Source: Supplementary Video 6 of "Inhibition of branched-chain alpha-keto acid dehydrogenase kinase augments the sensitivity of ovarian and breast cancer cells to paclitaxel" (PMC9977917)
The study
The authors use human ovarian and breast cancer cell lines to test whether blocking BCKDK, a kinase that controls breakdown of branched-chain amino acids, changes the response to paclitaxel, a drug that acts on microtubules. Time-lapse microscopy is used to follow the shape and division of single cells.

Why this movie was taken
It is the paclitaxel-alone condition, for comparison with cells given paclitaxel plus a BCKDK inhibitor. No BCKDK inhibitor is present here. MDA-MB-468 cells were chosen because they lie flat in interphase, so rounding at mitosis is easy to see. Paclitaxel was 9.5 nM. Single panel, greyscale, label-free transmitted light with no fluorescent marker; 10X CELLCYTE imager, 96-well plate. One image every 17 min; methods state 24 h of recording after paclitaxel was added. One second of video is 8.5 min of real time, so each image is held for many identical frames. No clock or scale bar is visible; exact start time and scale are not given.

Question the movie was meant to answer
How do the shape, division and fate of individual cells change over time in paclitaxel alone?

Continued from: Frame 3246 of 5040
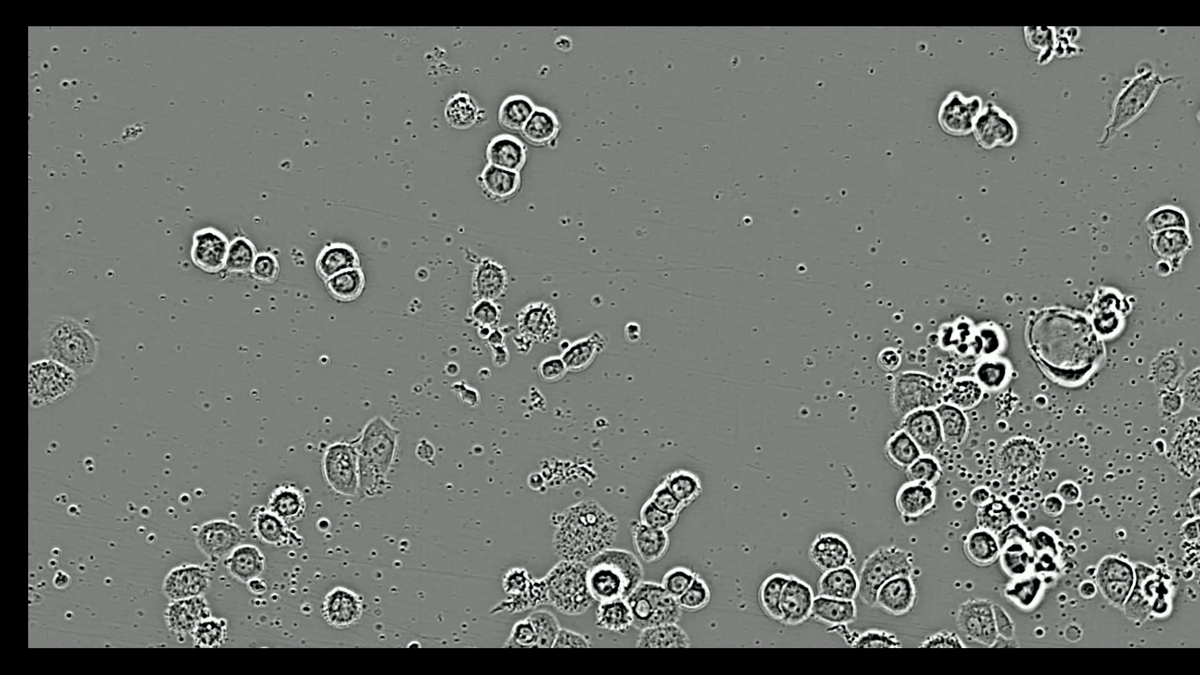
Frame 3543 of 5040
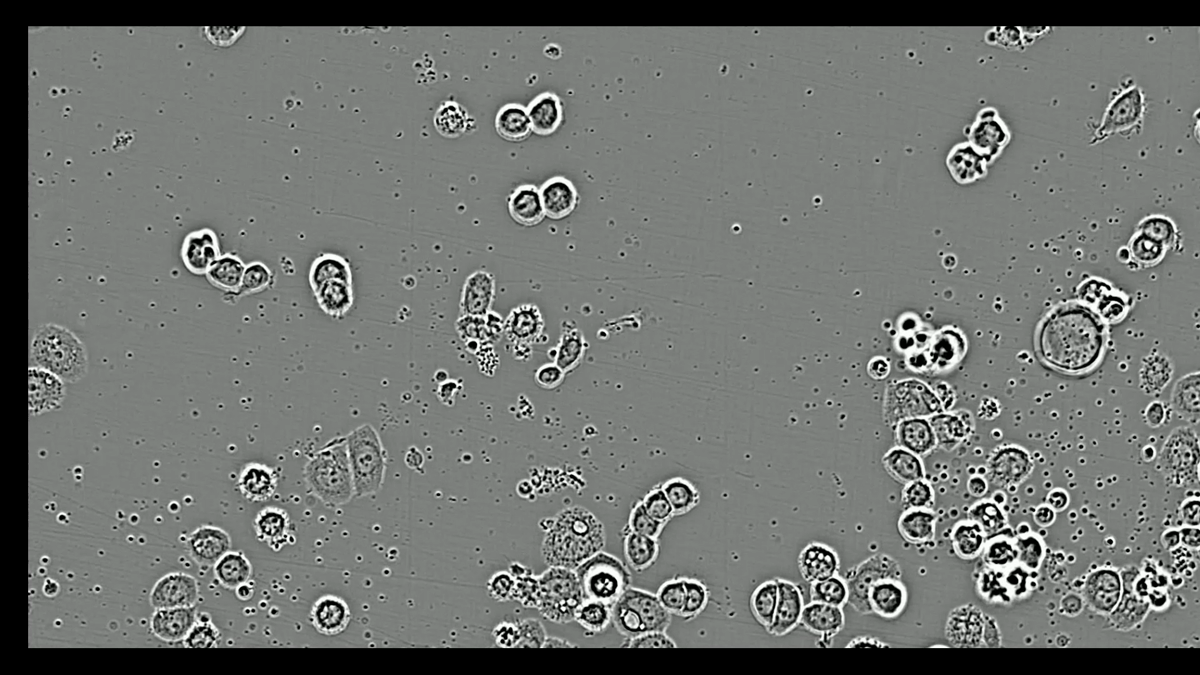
Over about an hour and a half, paclitaxel-treated cells keep dividing into two groups: some persistently bleb, while others remain attached or spread. In the isolated pair toward the upper right, both cells become progressively more lobed, and the bright cells above the right-hand island gather into a rosette of lobes. Continued actomyosin contraction fits, probably apoptotic. The largest of the three left-hand cells blebs again, while its two smaller neighbours show nucleolus-like spots and begin to flatten. That strengthens the case that they are living daughters of an unequal division, not apoptotic pieces. Beside the large smooth body, the lobed partners briefly smooth, then re-bleb, so neither blebbing nor its retraction settles fate.

The faint granular cell on the island stays flat with a clear margin, further weakening the rupture reading. At lower left, two flat neighbours spread more broadly. A cell in the lower-right group rounds within one or two imaging intervals and stays round, a candidate for mitotic entry, although detachment is possible. The topmost foursome separates into its two existing pairs, so this is lost adhesion, not division. Both cells of its lower pair then become full, mottled spheres with less distinct nucleoli, also suggesting mitotic entry.

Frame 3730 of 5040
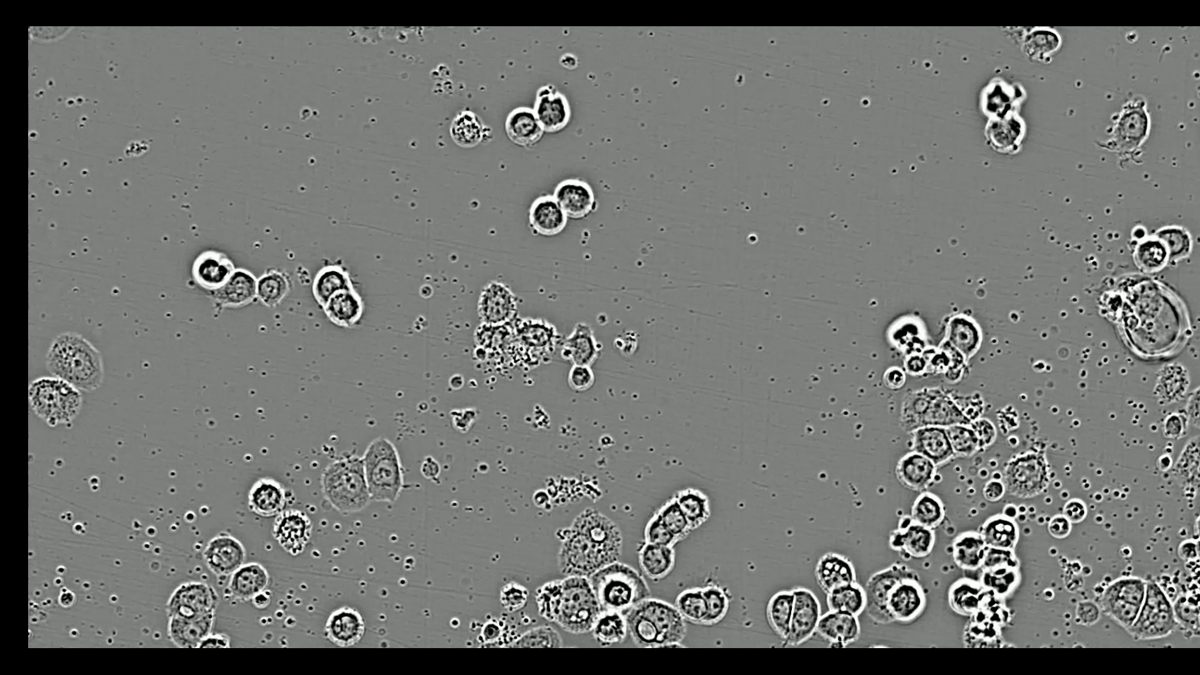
Over about 50 minutes, apoptotic-like break-up advances in some paclitaxel-treated cells, while others retract their blebs or stay attached. The sharpest change comes in the last imaging interval: the large swollen cell at far right loses its spherical outline, and its two lobed partners give way to a granular, vesicle-rich mass against it. The partners have probably fragmented; the large cell may be losing membrane integrity or volume control, though the overlapping debris obscures it.

Blebbing also begins in new cells. In the topmost mid-field pair, one cell grows a persistent knob, and the lowest cell of the right-hand chain becomes lobed. The upper-right pair remains contracted and lobed. Conversely, the largest of the left-hand trio smooths again, and a smooth, oval cell now stands apart in the rosette.

The faint island cell now shows clearer nucleus-like structure, favouring survival, and flat lower-right neighbours spread along a sharp border. The mitotic candidate nearby remains round; no clear cytokinesis is visible, so delayed mitosis or poor adhesion both remain possible.

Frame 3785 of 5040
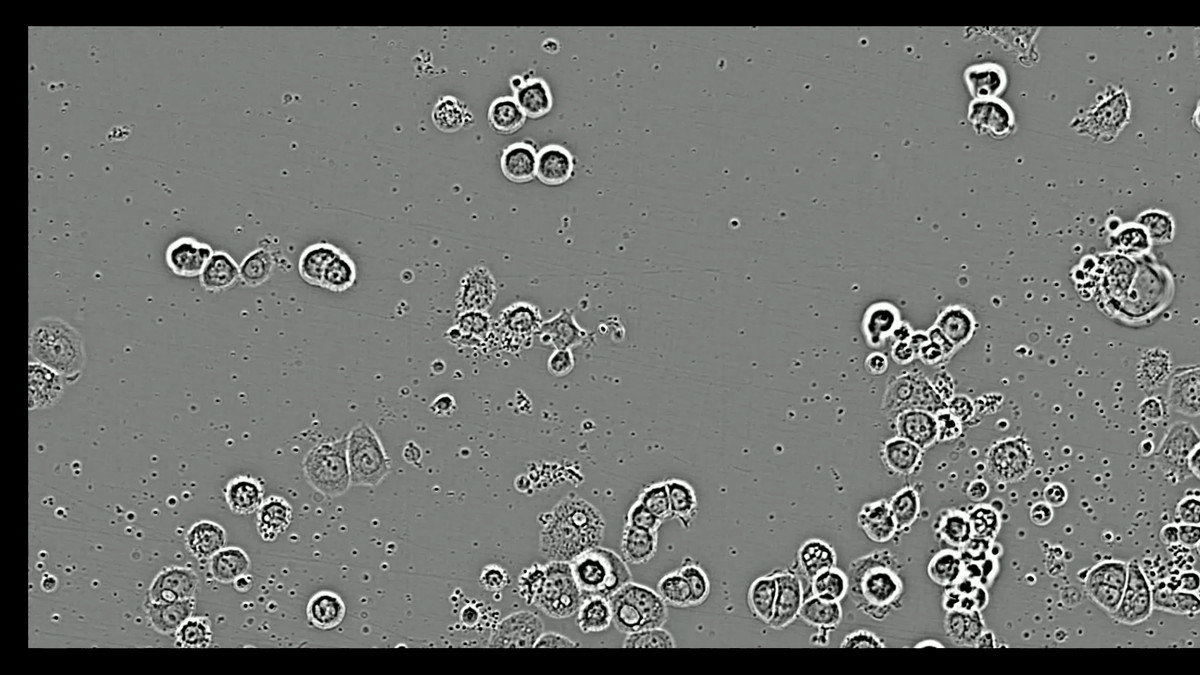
Over a single imaging interval of about 17 minutes, the cells again move both ways: some re-adhere and retract their blebs while another begins to bleb. In the right-hand island, the middle cell of the attached row loses its straight borders and shrinks into bright lobes. This fits a sudden actomyosin contraction as adhesions release, possibly early apoptosis; having been flat, it was not in obvious mitotic arrest just before. The granular flat cell nearby also withdraws its process and becomes more compact.

Conversely, the knobbed pair below that island smooths, with one cell becoming pear-shaped, and the upper-right pair loses many of its lobes. One mid-field cell extends pointed processes, suggesting renewed spreading.

The swollen far-right cell again has a rounded outline, with a granular body sharply bordered against it, so my suggestion that it was losing membrane integrity looks premature; overlap had obscured its margin. The mitotic candidate remains round, and no clear cytokinesis is visible.

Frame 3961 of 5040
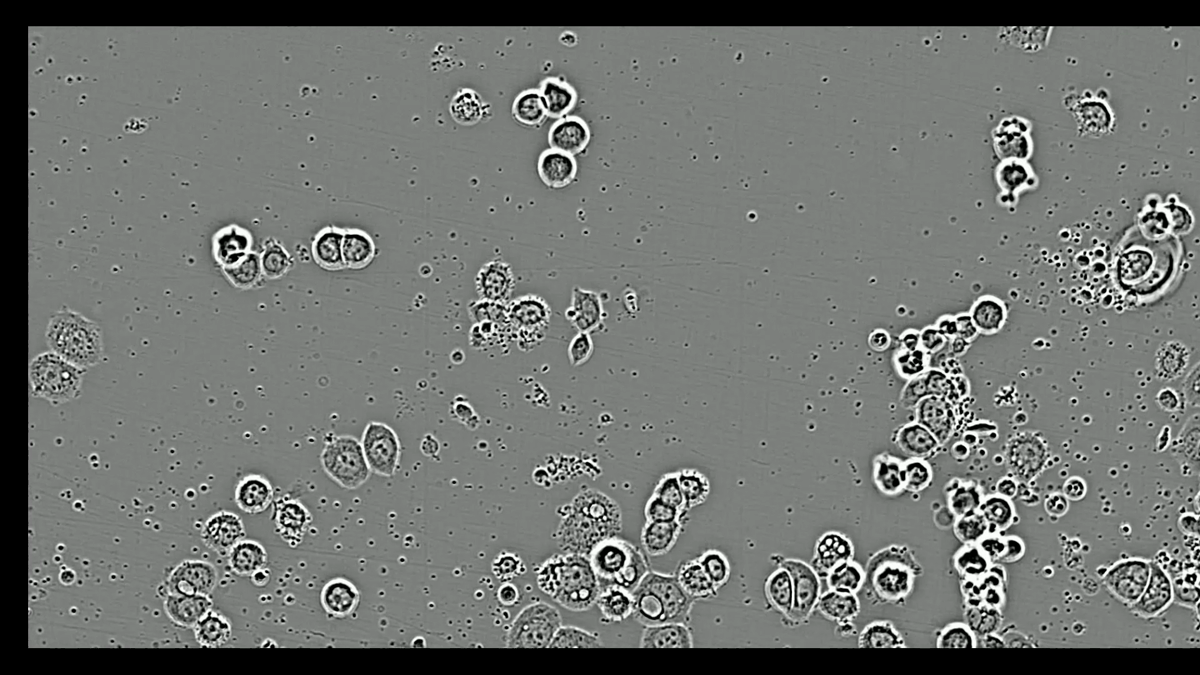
Over about 50 minutes, blebbing restarts in several paclitaxel-treated cells while a few others re-spread. The upper-right pair, which had smoothed, becomes lobed within about one imaging interval, then grows knobs on narrow necks, so its recovery was brief. Near the old rosette, the bright, bean-shaped cell contracts into a lobed body, while the smooth oval cell stays round and unlobed at the far end of the chain. The lobed middle cell of the island gives way to small vesicles, consistent with actomyosin-driven apoptotic blebbing and break-up.

At far right, vesicles from the fragmented cells scatter, while the sharply bordered granular body remains and now lies largely within the swollen cell's outline. Overlap is likeliest; engulfment is possible.

Mid-field, the pointed cell keeps its processes and its round neighbour becomes spindle-shaped, supporting renewed adhesion. The lower-left flat neighbours become more compact in the last interval, probably partly by retraction, though a focus shift may sharpen flat cells generally. The mitotic candidate stays round, and the upper pairs merely meet; I see no clear cytokinesis.

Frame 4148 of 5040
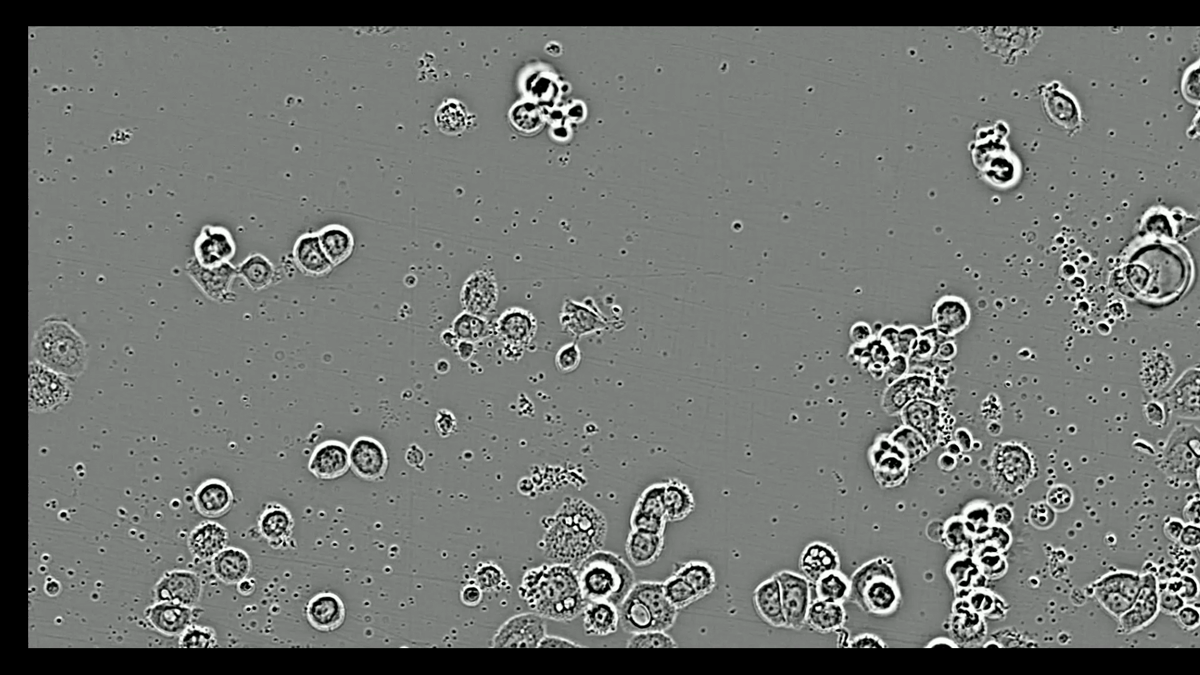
Over about 50 minutes, loss of adhesion is slow while blebbing is abrupt. In the topmost mid-field foursome, the two lower cells have been smooth, mottled spheres for about three hours. In the last imaging interval (about 17 minutes) they give way to a tight cluster of small lobes beside one bright sphere. Loss of nucleolus-like spots beforehand favours mitotic delay, so this could be a violent, multi-way mitotic exit; apoptotic blebbing would look the same at this stage.

The two flat lower-left neighbours retract one after the other and end round and refractile, so their earlier compaction was real retraction, not mainly focus. Each loses its prominent nucleoli as it rounds, which favours staggered mitotic entry, although simple detachment also blurs nuclei.

Shape change remains reversible: the granular upper-right cell becomes spindle-shaped, rounds, then elongates again, while a left-hand trio member spreads into an angular form. At far right, the granular body now crosses the swollen cell's margin, favouring overlap over engulfment. The mitotic candidate stays round, and no furrow is resolved.

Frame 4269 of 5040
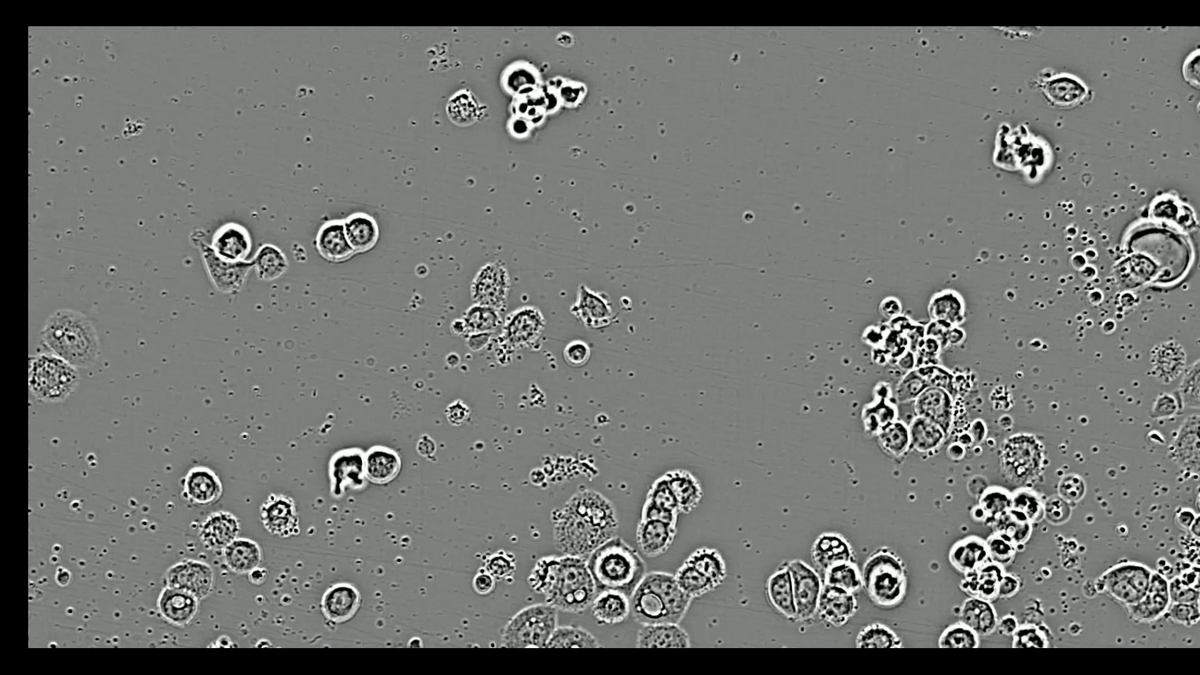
Over about 34 minutes, neighbouring cells again part ways, which suggests that each cell sets its own threshold for contraction. In the pair of smooth round cells at lower left, apparently the two that recently retracted, one grows a few lobes within an imaging interval. It is then thrown into a deeply notched, knobbly form while its partner stays smooth. The abrupt onset fits actomyosin-driven, probably apoptotic blebbing. It also makes simple detachment followed by death as plausible as mitotic arrest, since no division came between.

Blebbing remains reversible. The upper-right pair smooths to a near-dumbbell, then both cells become strongly lobed again. On the left edge of the right-hand island, a tightly lobed cluster opens: one cell bears knobs while the one below becomes angular and less refractile with a pointed end, suggesting renewed adhesion. The knobbed left-hand trio member also smooths into a sphere.

In the lower-right group, a refractile round body now lies inside an oval outline; overlap with its retracting flat neighbour is likelier than engulfment. I see no clear cytokinesis.

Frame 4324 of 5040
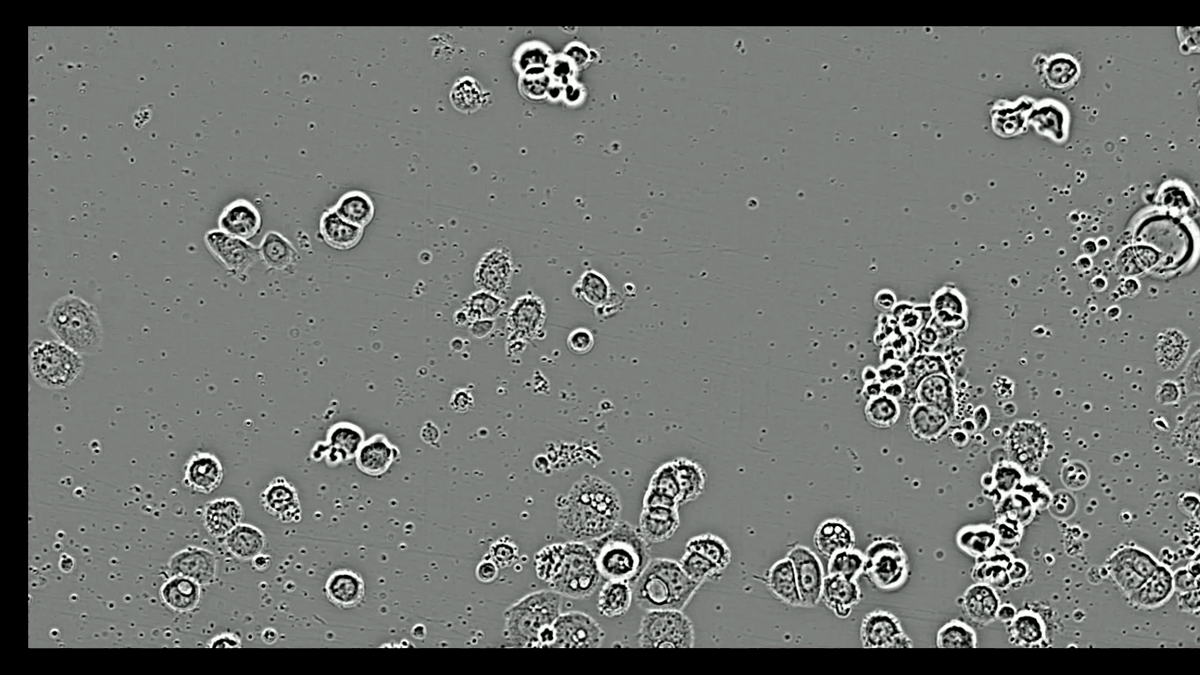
Over about 17 minutes, individual cells swing between contraction and relaxation. Along the left edge of the right-hand island, the knobbed cell gives way to several small, separate-looking round bodies, consistent with apoptotic fragmentation, although thin necks could still join them. Just below, the angular cell loses its point and becomes round and refractile again, so the re-adhesion I suggested did not hold.

In the lower-left pair, the deeply notched cell regains a rounded body but keeps a string of knobs on one side. Its cortex has partly recovered, or the blebs have gathered there. Its partner, smooth until now, puts out a few small lobes of its own, so blebbing has reached both cells within about an hour of rounding. The upper-right pair also loses lobes, one cell becoming smooth and bean-shaped, while the spindle-shaped cell above retracts into a sphere. By contrast, the small round member of the left-hand trio spreads into an angular form.

At far right, the outlines of the granular body and swollen cell visibly cross, further supporting overlap rather than engulfment. I see no clear cytokinesis.

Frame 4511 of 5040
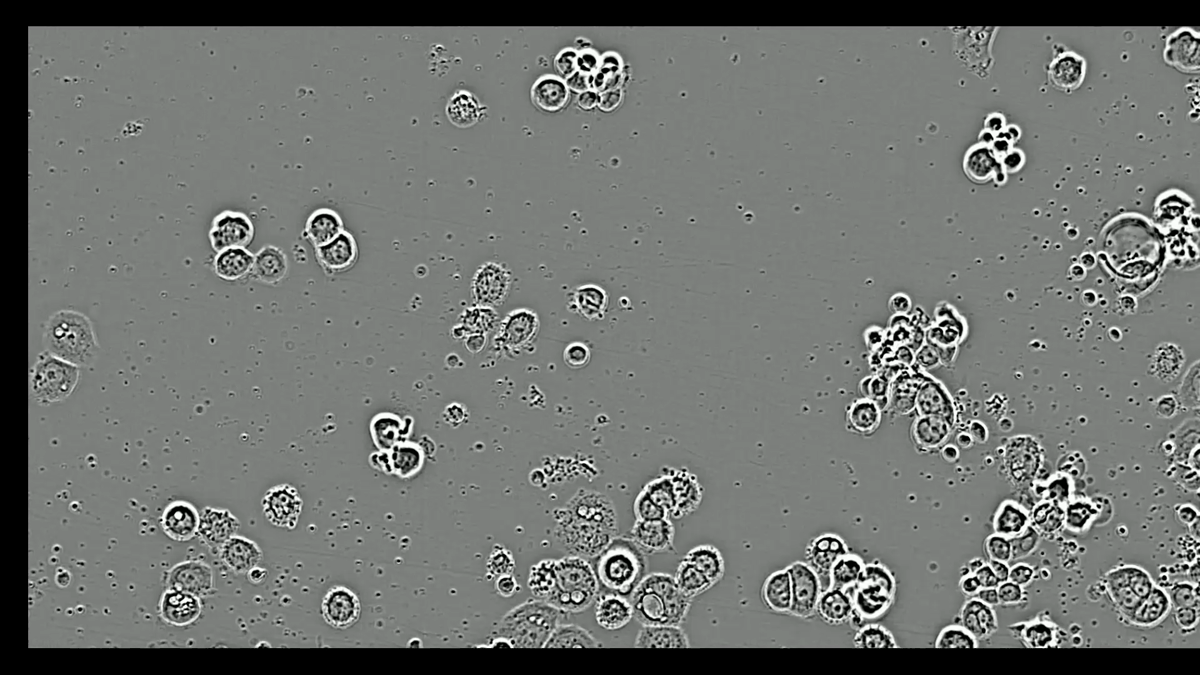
Over about 50 minutes, partners in the same cluster again reach different states, and most recent re-adhesion is lost. In the upper-right pair, lobes multiply until there is a tight bunch of small round bodies beside one smooth, rounded cell. Fragmentation or attached blebs could look the same. In the topmost mid-field cluster, the lobes resolve into a group of small, separately bounded bodies, some turning less refractile, beside a smooth sphere with nucleolus-like spots. Blebs would be expected to retract or detach, so a multi-way division after the long rounded phase becomes plausible.

The left-hand trio's angular cells round up within about half an hour, and the pointed mid-field cell withdraws its processes, so adhesion remains fragile. In contrast, a flat, granular cell extends into view at the upper edge, showing that spreading is still possible.

On the right-hand island's left edge, the small bodies gather into fewer, less distinct ones, weakening my fragmentation reading. The mitotic candidate at lower right, round for more than five hours, contracts and becomes lobed, possibly death or abnormal exit after mitotic delay. The far-right swollen cell shifts over the granular body, so overlap remains likelier than engulfment. No furrow is resolved.

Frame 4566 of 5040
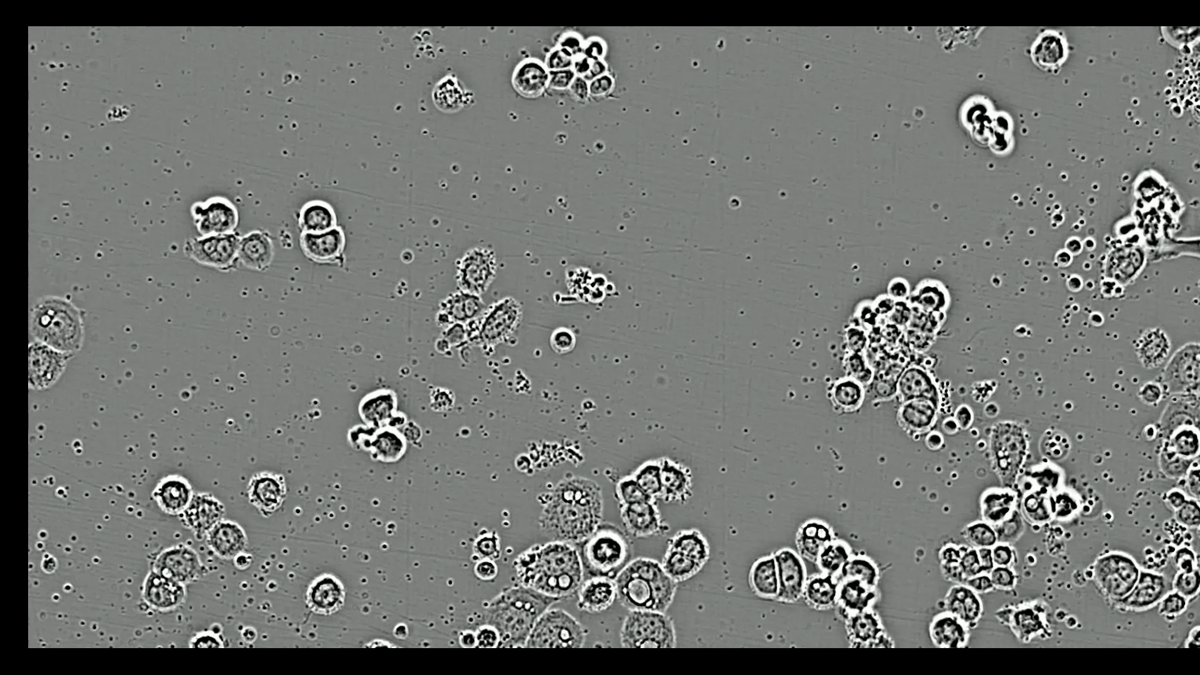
Over about 17 minutes, one weakly attached cell breaks up while others relax or re-spread. The small granular sphere in the middle of the field gives way to a loose cluster of vesicles, fitting rapid apoptotic fragmentation or rupture. In the upper-right pair, the bunch of small bodies draws into a few broad lobes; most were probably still-attached blebs, so my fragmentation reading there looks wrong.

At far right, the swollen cell's round outline disappears. Two bright edges now run from the fragmented cluster out of view, suggesting that the cell has swung away on a tether, though collapse of its membrane is possible. The granular body remains as a separate, clearly bounded oval cell, which strongly supports overlap rather than engulfment.

The lower member of the left-hand trio flattens again, and the granular cell below the right-hand island becomes pear-shaped, probably through renewed adhesion. In that island, the lower cell of the attached pair now has a dark diagonal band, possibly a metaphase plate or just a nuclear edge. I see no clear cytokinesis.

